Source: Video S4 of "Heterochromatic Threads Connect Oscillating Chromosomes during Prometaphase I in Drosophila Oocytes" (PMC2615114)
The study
The authors film and fix Drosophila melanogaster oocytes in meiosis I to examine how achiasmate homologs (partners that have not recombined and so lack chiasmata) behave on the spindle before metaphase I arrest.

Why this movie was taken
It is one of a set of live FM7/X oocytes in mid-prometaphase. The FM7 balancer suppresses X recombination, so the two X chromosomes are achiasmate; the small 4th chromosomes always are. Oocytes were classed as mid-prometaphase because the Xs were visibly separate from the main chromosomal mass, which contains the chiasmate autosomes. An approximately stage 13 oocyte, dissected into halocarbon oil, was injected with OliGreen (DNA, green) and rhodamine-conjugated tubulin (spindle microtubules, red); overlap looks yellow. Single panel, confocal maximum projection of 10 planes 1 µm apart, at 23–24°C. The printed clock runs from 0 to 94.25 min over 126 frames, about 45 s apart. No scale is given.

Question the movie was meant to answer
Do the achiasmate X chromosomes change position relative to each other, the main chromosomal mass and the spindle over time, and if so, how?

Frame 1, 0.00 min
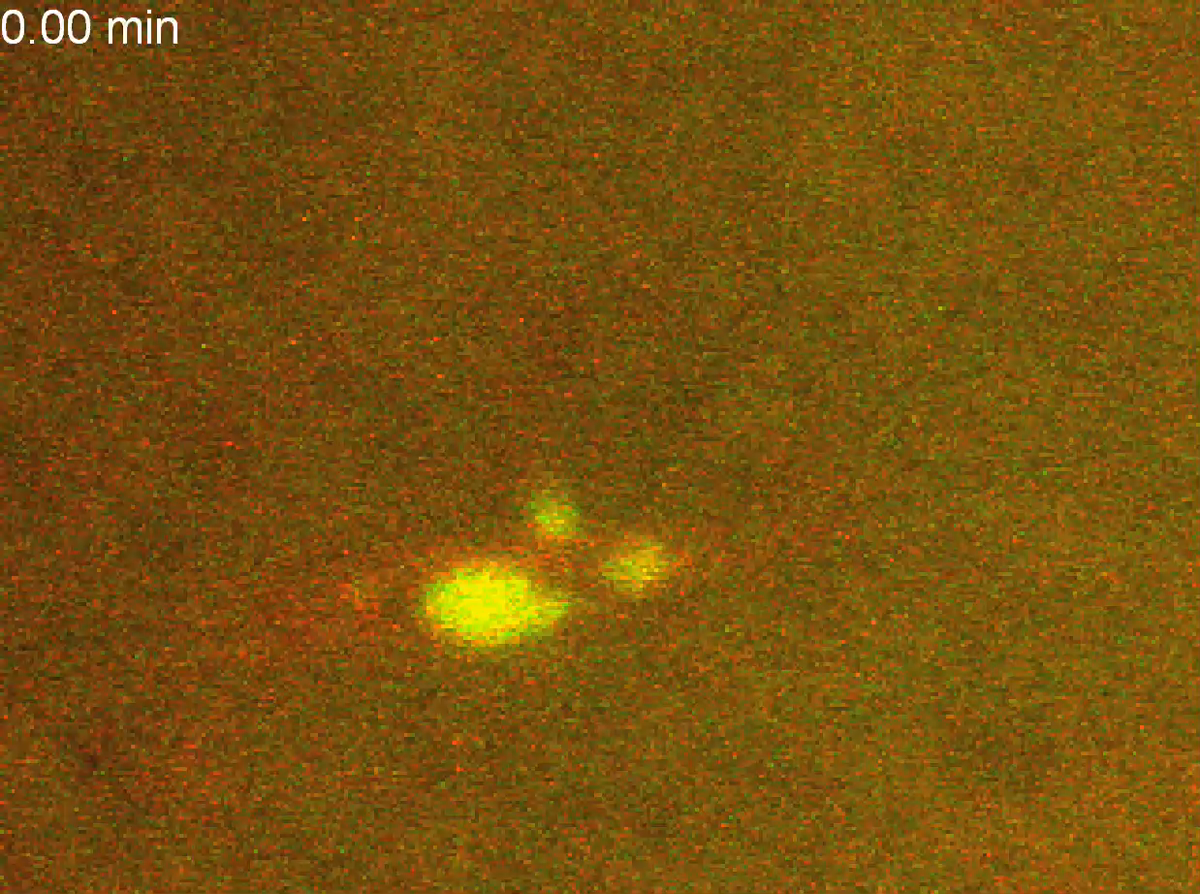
This oocyte is building its meiosis I spindle without centrosomes: in Drosophila females, microtubules gather around the chromatin and motors such as the kinesin-14 Ncd bundle them into poles. Chiasmata hold the recombined autosomes together against poleward pull, so they collect in one central mass. The X and FM7 have no such link. Other work shows that achiasmate homologs pair through heterochromatin, are joined by heterochromatic threads in prometaphase (PMC4207608), and that the chromokinesin Nod helps keep them on the spindle, pushing them away from the poles. The movie asks whether, once out of the mass, they hold fixed places or keep moving, and whether partners can change sides before metaphase arrest.

At the start, OliGreen shows a large, bright autosomal mass and two smaller, separate DNA bodies, most likely the X and FM7, though DNA dye cannot say which is which. Both lie toward the same side of the mass, one farther out and one offset laterally, so the partners are not balanced toward opposite poles. A very faint DNA speck on the opposite side may be a 4th; the taper on the mass could hold the other, or an autosome arm. Tubulin is weak but already elongated: it hugs the mass and the farther X, and tapers away on the opposite side for more than the length of the mass. The spindle axis therefore probably runs through the mass and that X, with the other X toward the spindle's flank. Neither pole is sharp.

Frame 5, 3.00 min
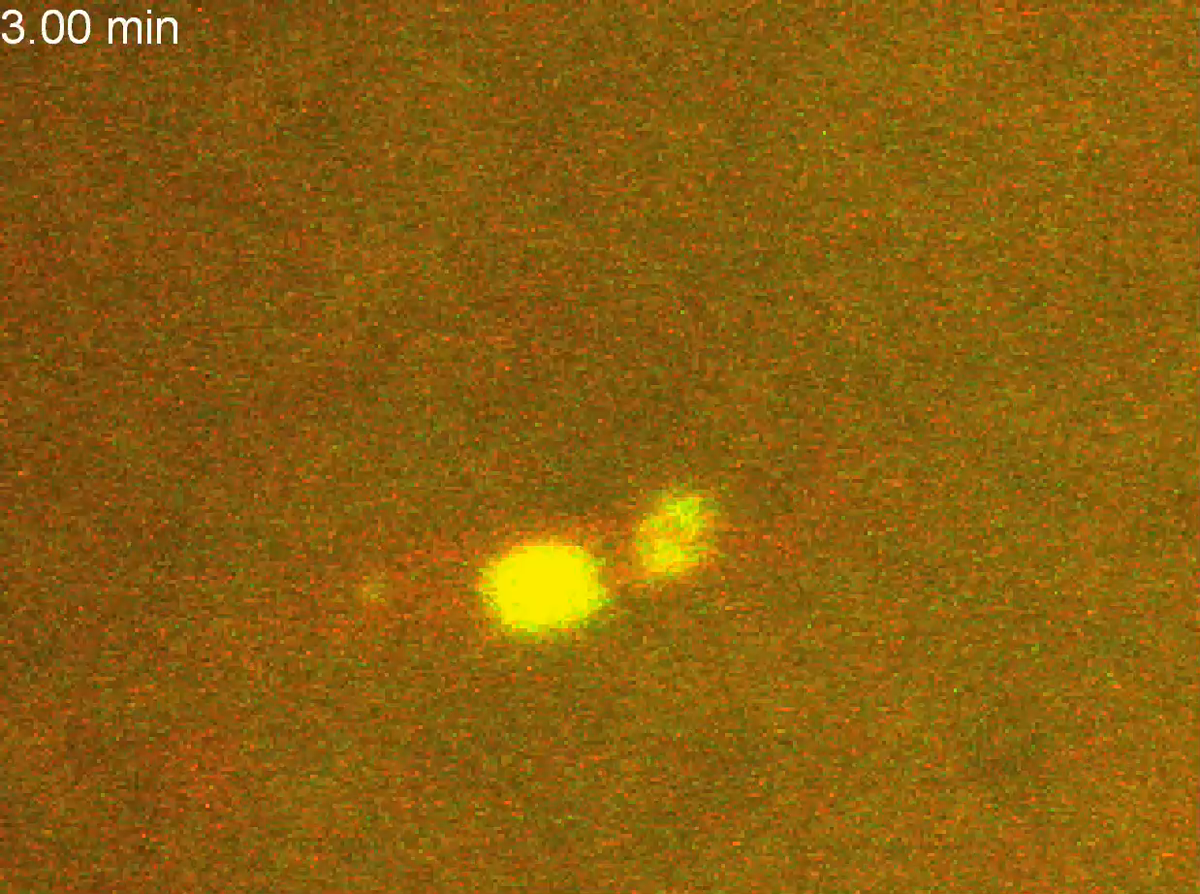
The two putative X chromosomes have moved next to each other while staying on the same side of the autosomal mass, so these achiasmate partners are mobile without being balanced toward opposite poles. The laterally offset one joined its partner within the first 45 seconds. Since then the pair has stayed together but rocked, its long axis tilting one way and then back. Microtubule motors probably move them, and heterochromatic threads, known from other work to link achiasmate homologs, could help draw them together. Neither is visible here, and a projection could make chromosomes at different depths appear to touch.

The autosomal mass has become rounder and lost its taper, as if an arm or small chromosome had been drawn in or turned out of view. Faint tubulin extends along both sides of the mass, now suggesting a spindle axis running roughly through the mass and the X pair. A tiny, weak DNA spot in the opposite half is probably a 4th chromosome; its partner is unresolved.

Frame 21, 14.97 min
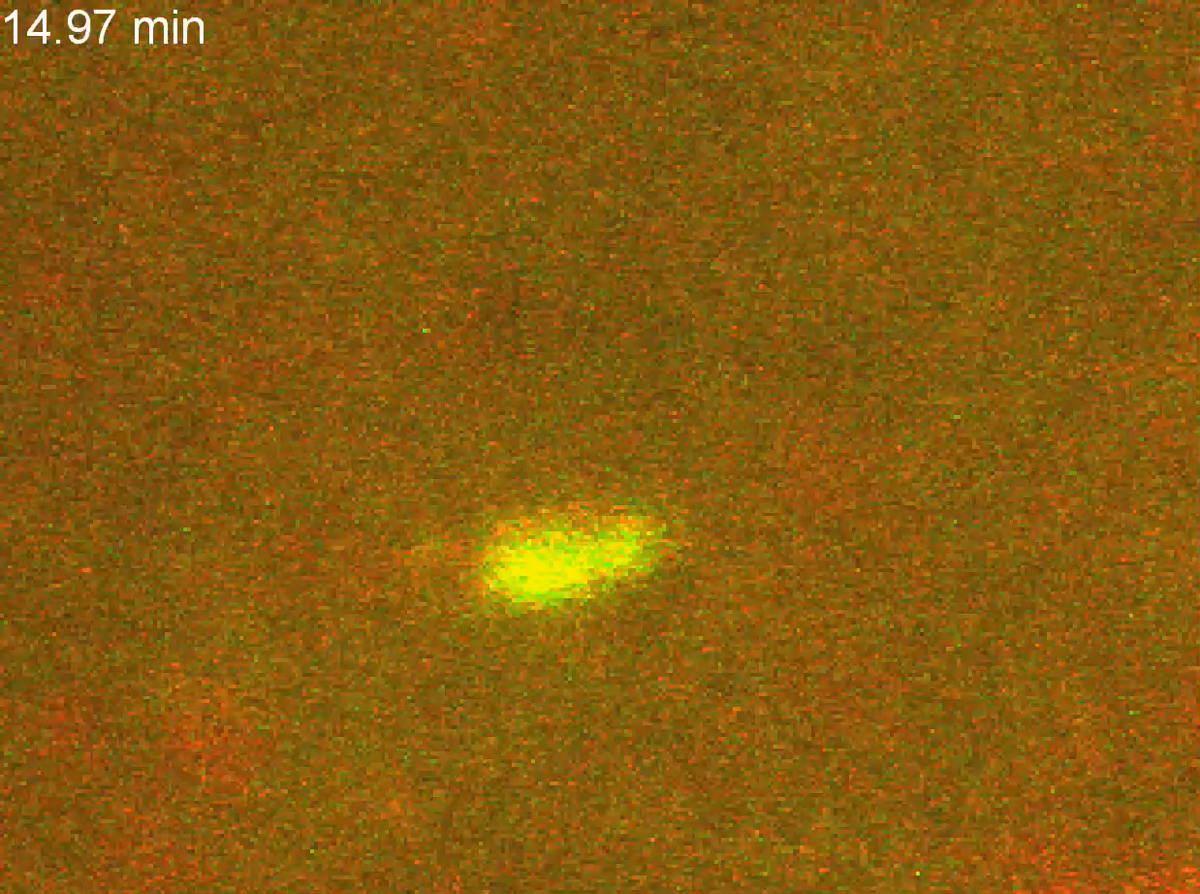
The achiasmate chromosomes have moved inward toward the autosomes from both sides, so being outside the mass is not a fixed state. The X pair first swung until its long axis pointed at the mass, and its outer member reached its farthest point at about 4.5 min. It then reversed and closed the gap by about 7.5 min. Contact is not yet firm: the gap partly reopened at about 12 min and closed again within a minute. The pair now forms a blunt extension of the mass, with the two partners no longer distinguishable. They are still on the same side, so they have not bi-oriented. The putative 4th on the opposite side hardly shifted until about 7 min, then approached, and after about 12 min it can no longer be followed reliably beside the mass.

Inward movement from opposite sides fits a plus-end-directed push such as Nod's, or pull through heterochromatic threads, but neither is visible. The outward excursion and brief reopening suggest inward travel with oscillation on top. The mass and Xs also slid together by about half the length of the mass, away from the X side, between 9 and 10.5 min and recovered about half of it by 12 min, while nearby tubulin-rich patches stayed put, so the spindle itself probably moved. All DNA signal has dimmed and blurred since about 11 min, probably because the spindle drifted in depth, so contact may be partly overlap.

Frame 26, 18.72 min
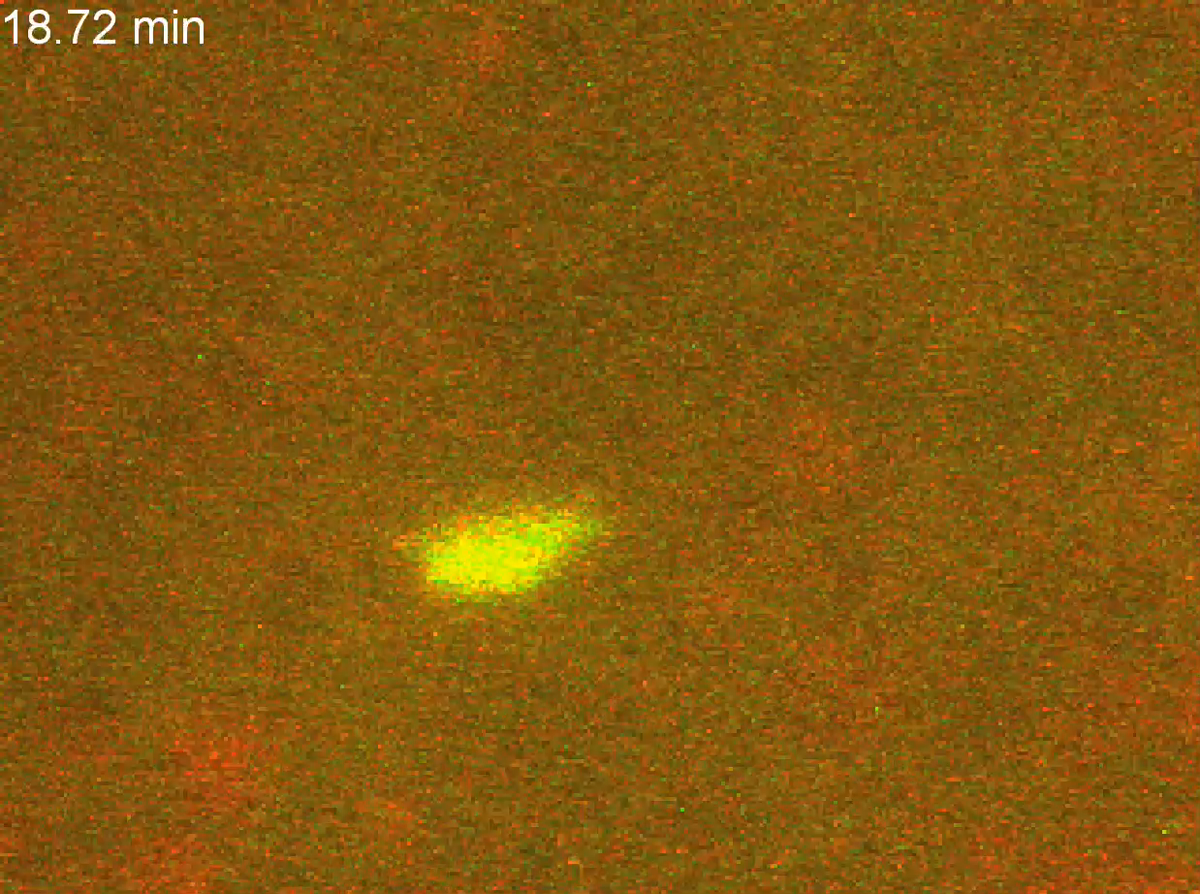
The X pair has stayed in contact with the autosomes for about 6 minutes since the gap last closed, on the same side, so the inward movement was more than a momentary swing, and the partners still have not bi-oriented. At about 16.5 min a shallow notch briefly marked the junction between the pair and the autosomal mass. By 18.7 min the pair looks like a smoother, tapering extension, but the DNA signal is still dim and blurred, so this need not mean closer packing. The two Xs cannot be told apart. A faint DNA spot shows close to the opposite end of the mass at 18 min, possibly the 4th that came in earlier, but it is not traceable from frame to frame.

The chromosomes also shifted together, mostly between about 15.7 and 17.2 min, away from the X side and roughly along the presumed spindle axis, then nearly stopped. Nearby tubulin-rich patches did not follow, so the whole spindle probably slid through the cytoplasm, though flow at another depth could do the same. Faint tubulin still tapers from the mass opposite the Xs, consistent with a spindle half there, but no pole is clear.

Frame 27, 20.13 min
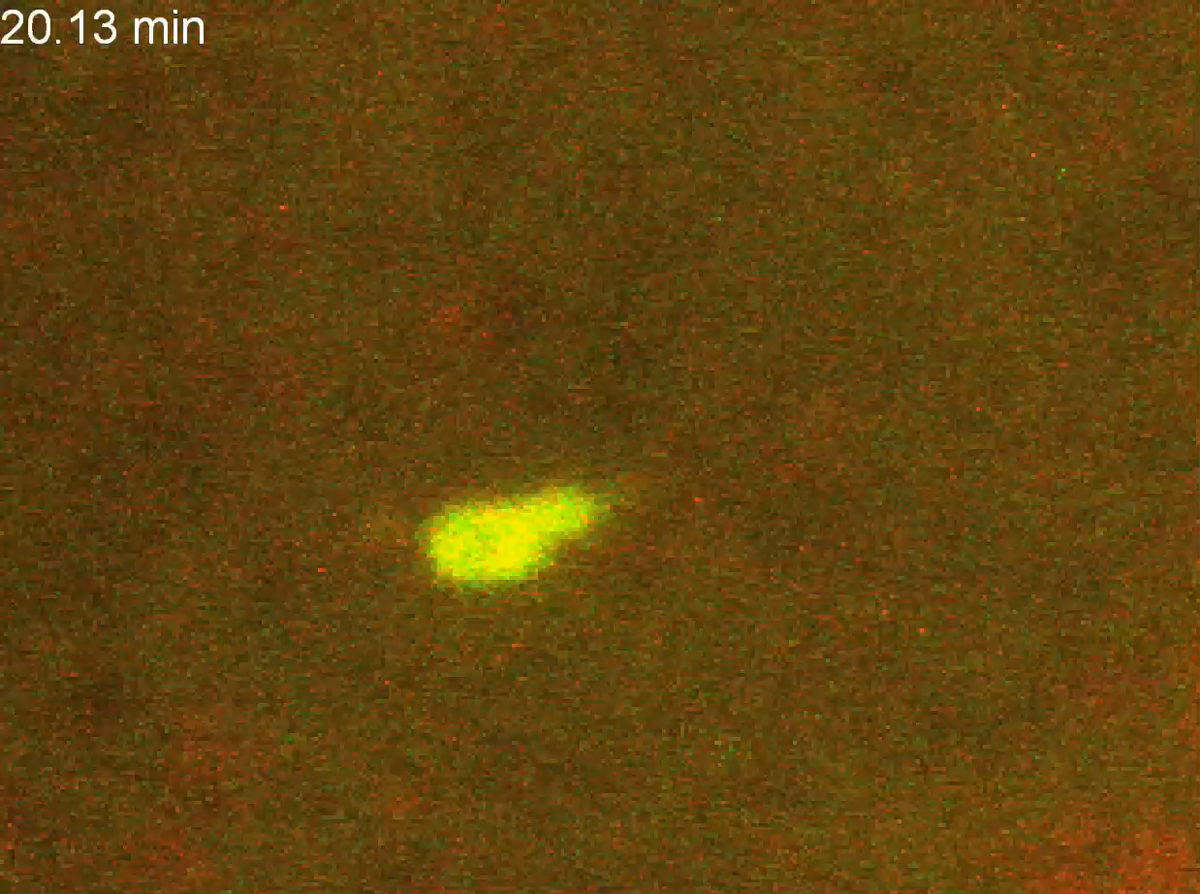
The X pair is still a distinct body docked against the autosomes, not merged into them. OliGreen now shows it as a blunt lobe joined to a rounder autosomal mass, with a clear indentation along one flank of the junction. The lobe reaches about as far from the mass as it did at 18.7 min, so the Xs have probably not moved outward. Background fell and chromosome edges sharpened together, as expected from refocusing or changed imaging settings, so the clearer outline is not itself a chromosome movement.

Both achiasmate partners still appear to share one side. Inward push and poleward pull on them may be roughly balanced here, though the forces are not visible. The chromosomes have barely shifted in the cytoplasm, so the earlier slide has not resumed. Faint tubulin extends beyond the X lobe and weakly from the opposite end of the mass, supporting a spindle axis through both, but no poles or 4ths are resolved.

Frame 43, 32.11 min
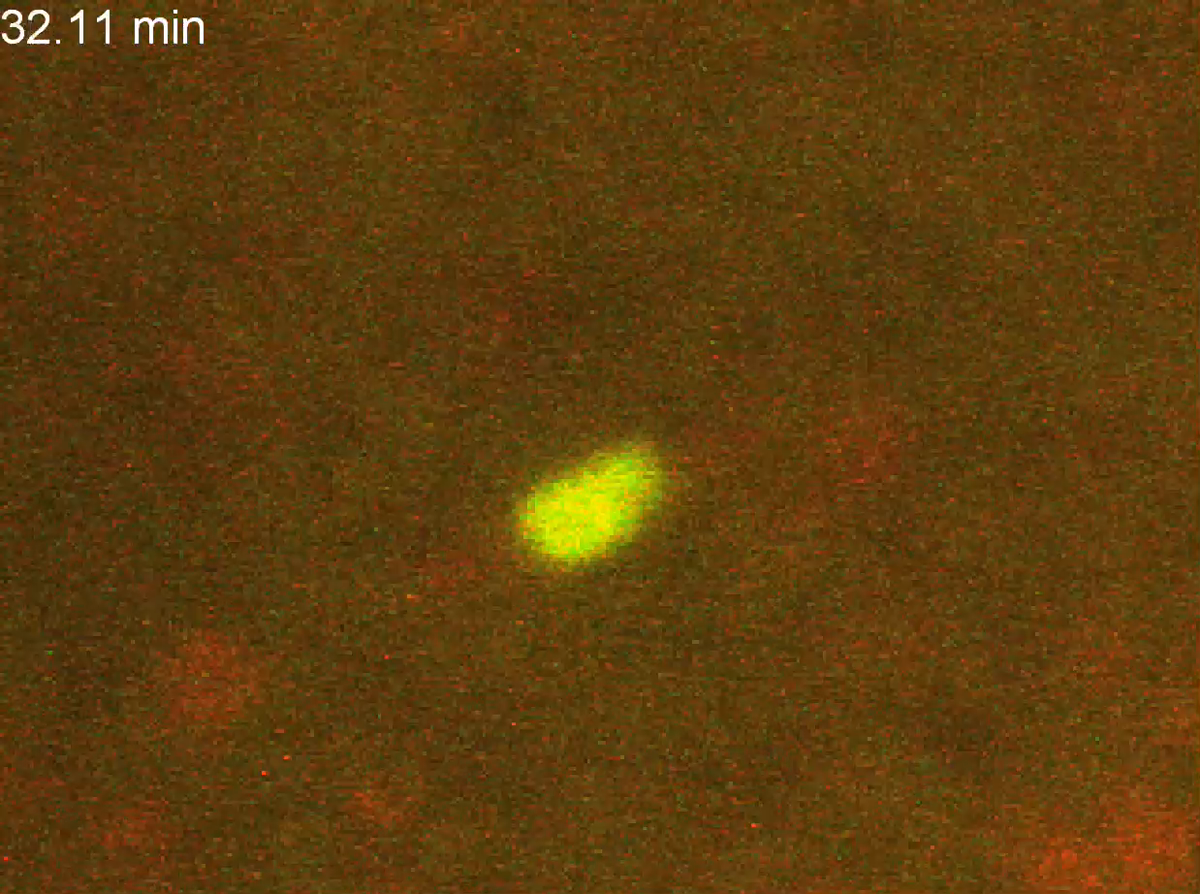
The X pair remains docked on the same side of the autosomes for another 12 minutes, so the achiasmate partners still have not bi-oriented. The X lobe is not rigid, however. It shortened against the mass by about 26 min, narrowed and reached out again by 28–30 min, then became short and broad by 32 min. Shifting inward push and poleward pull could produce such small excursions, though tilting in depth would look similar.

The autosomes and Xs turned together by roughly 20°, mainly between 24 and 26 min. Faint tubulin at both ends now lies along the new axis, so the whole spindle probably rotated. The chromosomes also shuttled along the spindle axis: they moved toward the X side by about 22 min, lost about half of that by 28 min, advanced again by 29 min, then slipped back slightly. The net movement reverses the earlier slide, while the tubulin-rich patches nearby moved much less. Cytoplasmic flow or cortical forces could shift the spindle. Poles and 4ths remain unresolved.

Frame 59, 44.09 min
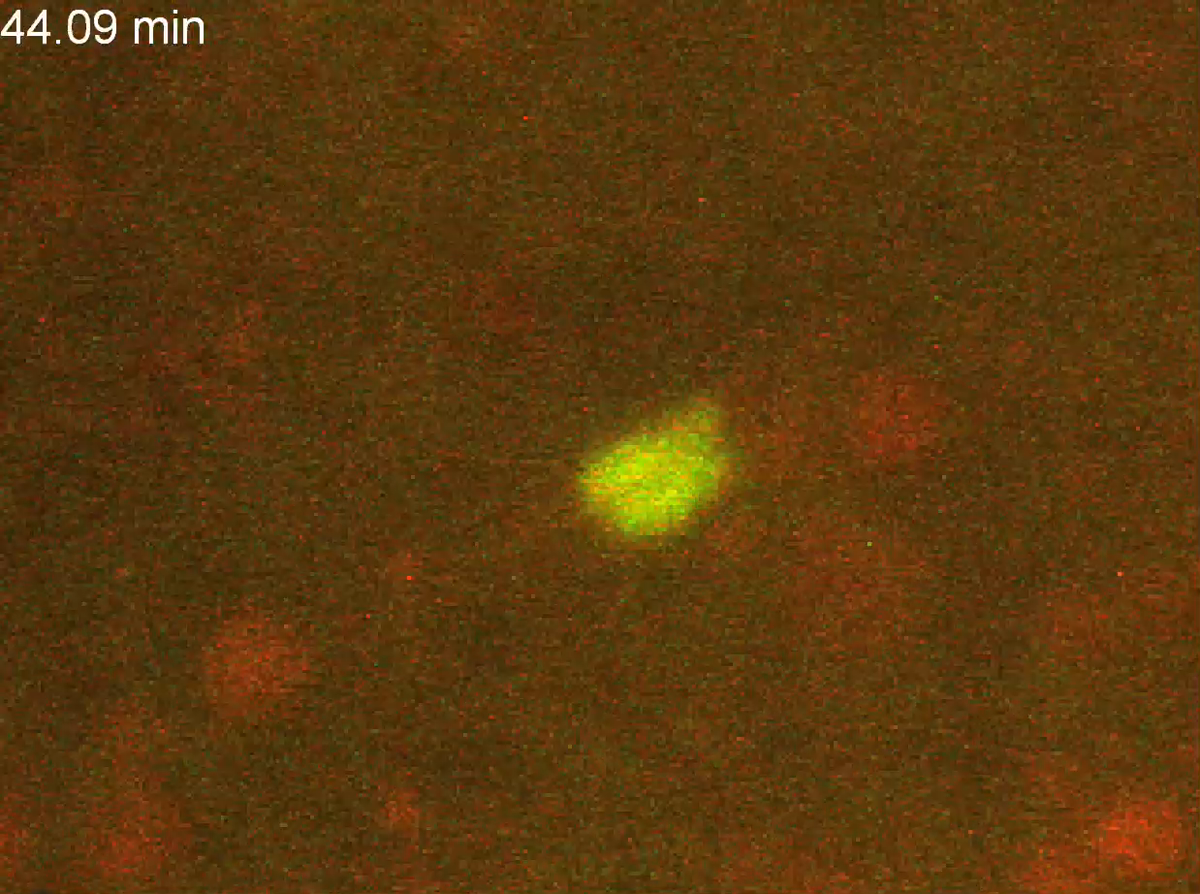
The X-side lobe has shrunk from a broad cap to a small, faint tip, so most of the achiasmate DNA now probably lies against or within the outline of the autosomes. The lobe first reached out and narrowed, by about 36-38 min. From 40 min the autosomal mass looked rounder, and by 44 min only a weak projection remained, set off to one flank. One X may have been drawn in while the other, or just an arm, stays out; a tilt in depth could also hide it. General OliGreen fading does not explain why the tip is dim relative to the mass. No DNA body has appeared on the opposite side, so bi-orientation is still not shown.

The chromosomes kept shuttling roughly along the spindle axis. They slid away from the X side by nearly a third of their length at about 35 min, recovered by 37 min, and from 41 min moved to and fro in abrupt steps, ending displaced toward the X side. The tubulin-rich patches around them shifted far less at each step. The spindle therefore probably moves as a unit in jumps. Weak tubulin persists on the X side, but the poles and 4ths remain unresolved.

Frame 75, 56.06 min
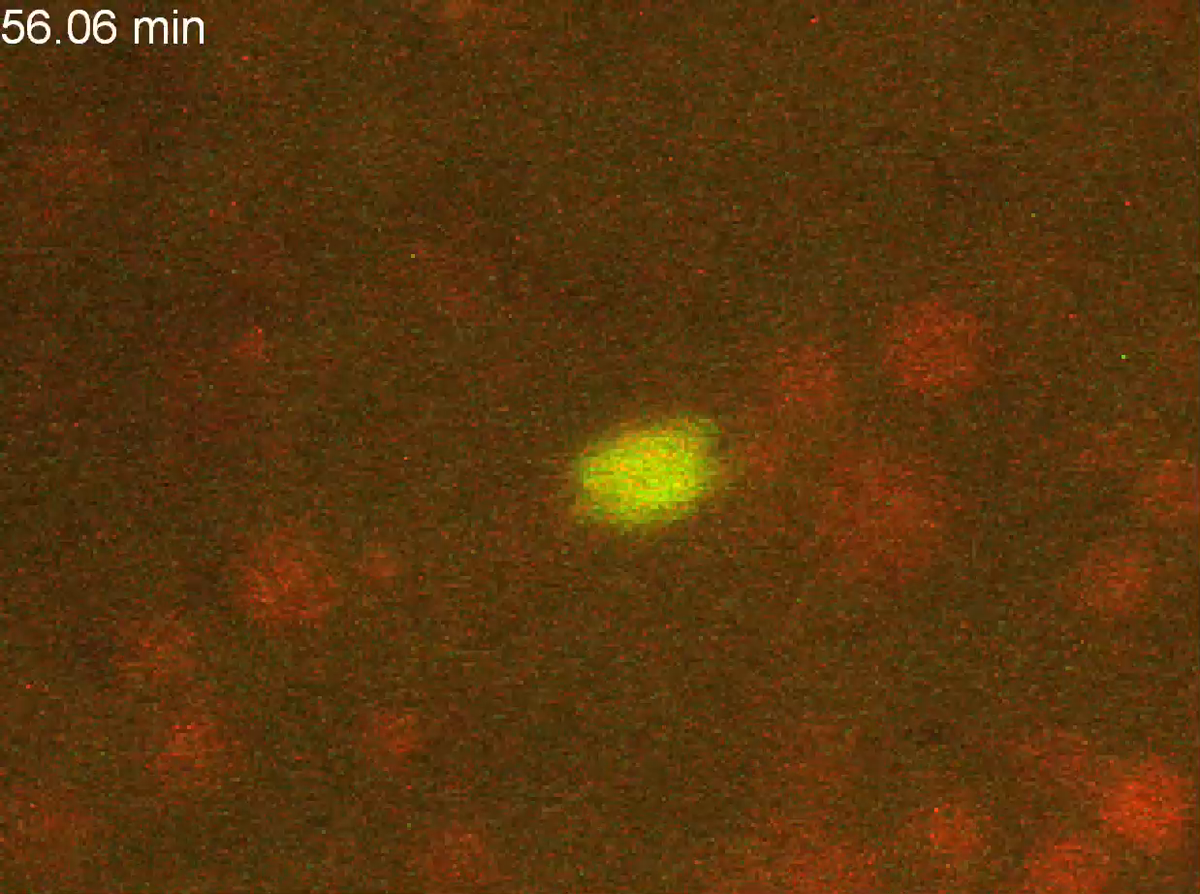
The achiasmate Xs are now probably mostly gathered with the autosomes, so the chromosomes form one largely compact mass. The X-side projection is no longer constant, but it has not gone for good: it faded at about 46 min, a sharp little point came back at 48.6 min, and a slight taper showed again at about 55 min. No separate DNA body has emerged on either side. Such brief, shrinking returns suit congression with small oscillations still running, or an arm tugged toward that pole, though a tilt in depth could hide and reveal the tip. One mass cannot show whether the partners now face opposite poles, because OliGreen does not distinguish the Xs inside it.

From about 52 min the mass narrowed into a slanted oval. Tension across it could stretch it this way, or it could have turned in depth.

The mass edged toward the former X side until about 50 min, jumped back by 52 min, then partly returned, while nearby tubulin-rich patches drifted only slowly. The spindle is therefore probably still being moved. Some weak X-side tubulin now resolves into rounded cytoplasmic patches, so it is not all spindle.

